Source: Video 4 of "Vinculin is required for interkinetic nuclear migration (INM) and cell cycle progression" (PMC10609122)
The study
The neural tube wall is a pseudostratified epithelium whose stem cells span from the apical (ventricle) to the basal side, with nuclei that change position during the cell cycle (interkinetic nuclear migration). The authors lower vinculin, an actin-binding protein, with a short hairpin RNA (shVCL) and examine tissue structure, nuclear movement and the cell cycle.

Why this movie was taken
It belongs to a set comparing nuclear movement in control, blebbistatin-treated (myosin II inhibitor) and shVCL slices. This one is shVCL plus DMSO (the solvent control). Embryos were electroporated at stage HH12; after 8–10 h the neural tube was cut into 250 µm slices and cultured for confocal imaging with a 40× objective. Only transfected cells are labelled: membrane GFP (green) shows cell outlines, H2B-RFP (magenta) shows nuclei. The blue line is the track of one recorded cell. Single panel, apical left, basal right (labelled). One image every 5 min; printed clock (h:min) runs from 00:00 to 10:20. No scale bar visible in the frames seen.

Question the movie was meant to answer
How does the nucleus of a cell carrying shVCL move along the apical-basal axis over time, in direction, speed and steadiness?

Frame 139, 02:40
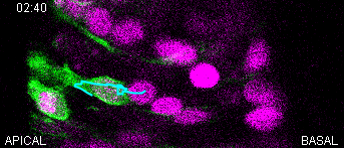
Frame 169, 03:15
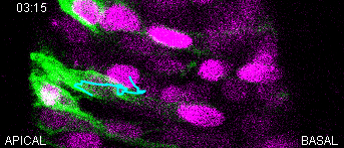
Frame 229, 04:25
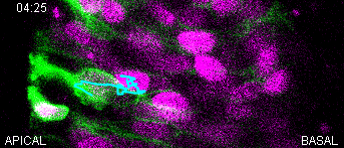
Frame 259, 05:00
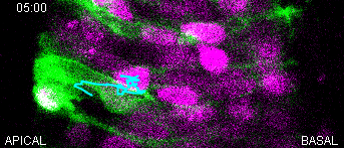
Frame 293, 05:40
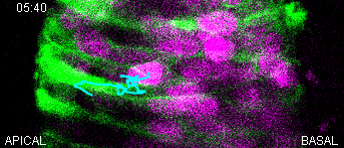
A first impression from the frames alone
The tracked nucleus backs up and starts its long dwell as another nucleus moves apically toward it, and it may later pass that same nucleus. The notes describe the tracked nucleus's backstep (02:40-03:15), its dwell (03:35-05:10), an untracked nucleus's apical dash (mainly 03:00-03:15) and the exchange of depths (07:00-08:20) as separate events. In the contact sheets they may be one encounter. The dashing nucleus advances apically on a nearly shared path while the tracked nucleus retreats. It advances again after 03:50, then lies just basal to the tracked nucleus throughout the dwell. A nucleus in that place is the one passed later, although nuclei overlap there around 05:40-06:10 and its identity is uncertain. The two are not touching at 03:15: fainter nuclei and about two nuclear lengths separate them, so any effect would have to pass through intervening cells or fluid. Inference: counter-traffic in a crowded wall may cause the backtracking and waiting otherwise put down to vinculin loss. Chance timing in one pair is an equally simple explanation.

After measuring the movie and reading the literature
Nucleus backs up near an oncoming nucleus
In a vinculin-depleted chick neural tube, one nucleus drifts backwards and stalls around the time another rushes apically nearby, but its drift begins slightly earlier and a single pair cannot show that one caused the other.

First, what is missing. Deciding whether oncoming nuclei make others back up needs many encounters, depth-matched pairs without an oncoming nucleus, 3D positions and all nuclei labelled. None can be obtained from these single-plane-looking movies with sparse labelling. There is one encounter.

In the early neural tube, nuclei returning to the ventricle to divide pass others drifting outward. The tracked nucleus T retreats 24 px apically between 02:35 and 03:20 while three neighbours move 1-6 px the other way. Nucleus D rushes about 64 px apically by 03:15. Both events are real.

T starts first: D's apical edge is steady until 02:50 and its centroid until 03:00, in both Video 4 and the overlapping Video 7. But the lead is small. Only 6 of T's 24 px come before D's edge moves, against a step SD of 4.5 px, and about 18 px overlap D's movement. The order therefore leans against D as trigger without excluding a contribution. When D stops, T moves 15 px towards it. T retreats during 2 of D's 3 advances (the second within its normal wandering, the third on automatic tracks). Step velocities correlate at best at r=0.26, chance 95th percentile 0.24, with no consistent lag. The paths lie 25-40 px apart.

Video 7, the paper's example of shVCL basal-to-apical movement, is the same field from 02:45, and D is its tracked nucleus. It shows D turning back basally by 04:45, within T's dwell, and makes it doubtful that D is the nucleus beside T at 05:00. Later registration is weaker, so that identity stays open.

A control nucleus, 1 of 1 examined, backs up 21 px with no comparable dash seen. Control trajectories also reverse and pause (Fig. 4G). Fig. 6 shows no significant shVCL effect on this direction of movement in 18 cells per condition, and the text calls it passive, driven by compression. The explanation the first reader set out to challenge is not the paper's for this direction. A reviewer raised neighbour compression for the opposite direction; the authors disagreed.

Neighbour nudging was proposed in zebrafish retina, and whole-population tracking later found no correlation between neighbouring nuclear speeds. 

Seen: two movements overlapping in time, T slightly first. Untested: any cause. I favour ordinary noisy movement with coincident timing (about 70%); D as trigger about 5%, as contributor about 12%. What remains is a note that Videos 4 and 7 show neighbouring cells in one field.

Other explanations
(a) D starts the backstep: about 5%. Against: order and lateral gap. For: the lead is small.
(b) D does not start it but adds to it (02:55-03:20): about 12%. For: overlap; 2 of 3 advances. Against: intervening space, T's reversal towards D, no lag placing D first.
(c) A local group movement carries T: about 10% as the main cause. By eye the green cell just apical to T recedes at about 02:55-03:35; its nucleus could not be tracked reliably.
(d) D blocks T through the dwell: about 2%; D itself moves about 40 px during it.
(e) Bulk drift: under 1% for the axial part; it does explain part of the lateral shift (B, E, M moved 5-10 px the same way).
(f) Vinculin loss makes this backstep: not testable from one cell; group data show no effect on this direction (Fig. 6 A'-C').

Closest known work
Nearest: PMC7538155 (opened). Zebrafish retina, 3D population tracking: no correlation between a nucleus's speed and its nearest neighbours', by position and direction, including one 2-min step before or after. Same hypothesis, negative. Differs: species, nearest neighbours only (D is further away), short delays.
PMC2791877 (opened): stochastic movement between dashes; 'nudges of neighboring cells' suggested.
PMC11659106 (opened): mouse; apical movement slows with density, stationary nuclei may be displaced laterally when passed.
PMC10609122: source, opened.
PMC5931692, PMC4309187: seen in search only.
Left as new: only that T and D are neighbours in one field, with this one timing; no new principle.

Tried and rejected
My first version said the order defeats the causal reading and that T led by about 20 min; the re-measurement shows an edge lead of 10-15 min resting on 6 px, so I weakened it. Tracking of G, F1, F2 collapsed onto brighter nuclei. Green-cell tip by threshold saturated. Line extraction in Video 3 was contaminated. Micrometres not given: no scale bar in the movie. Registration of Video 7 after 04:10 has NCC 0.45-0.69 and late automatic tracks may swap nuclei.

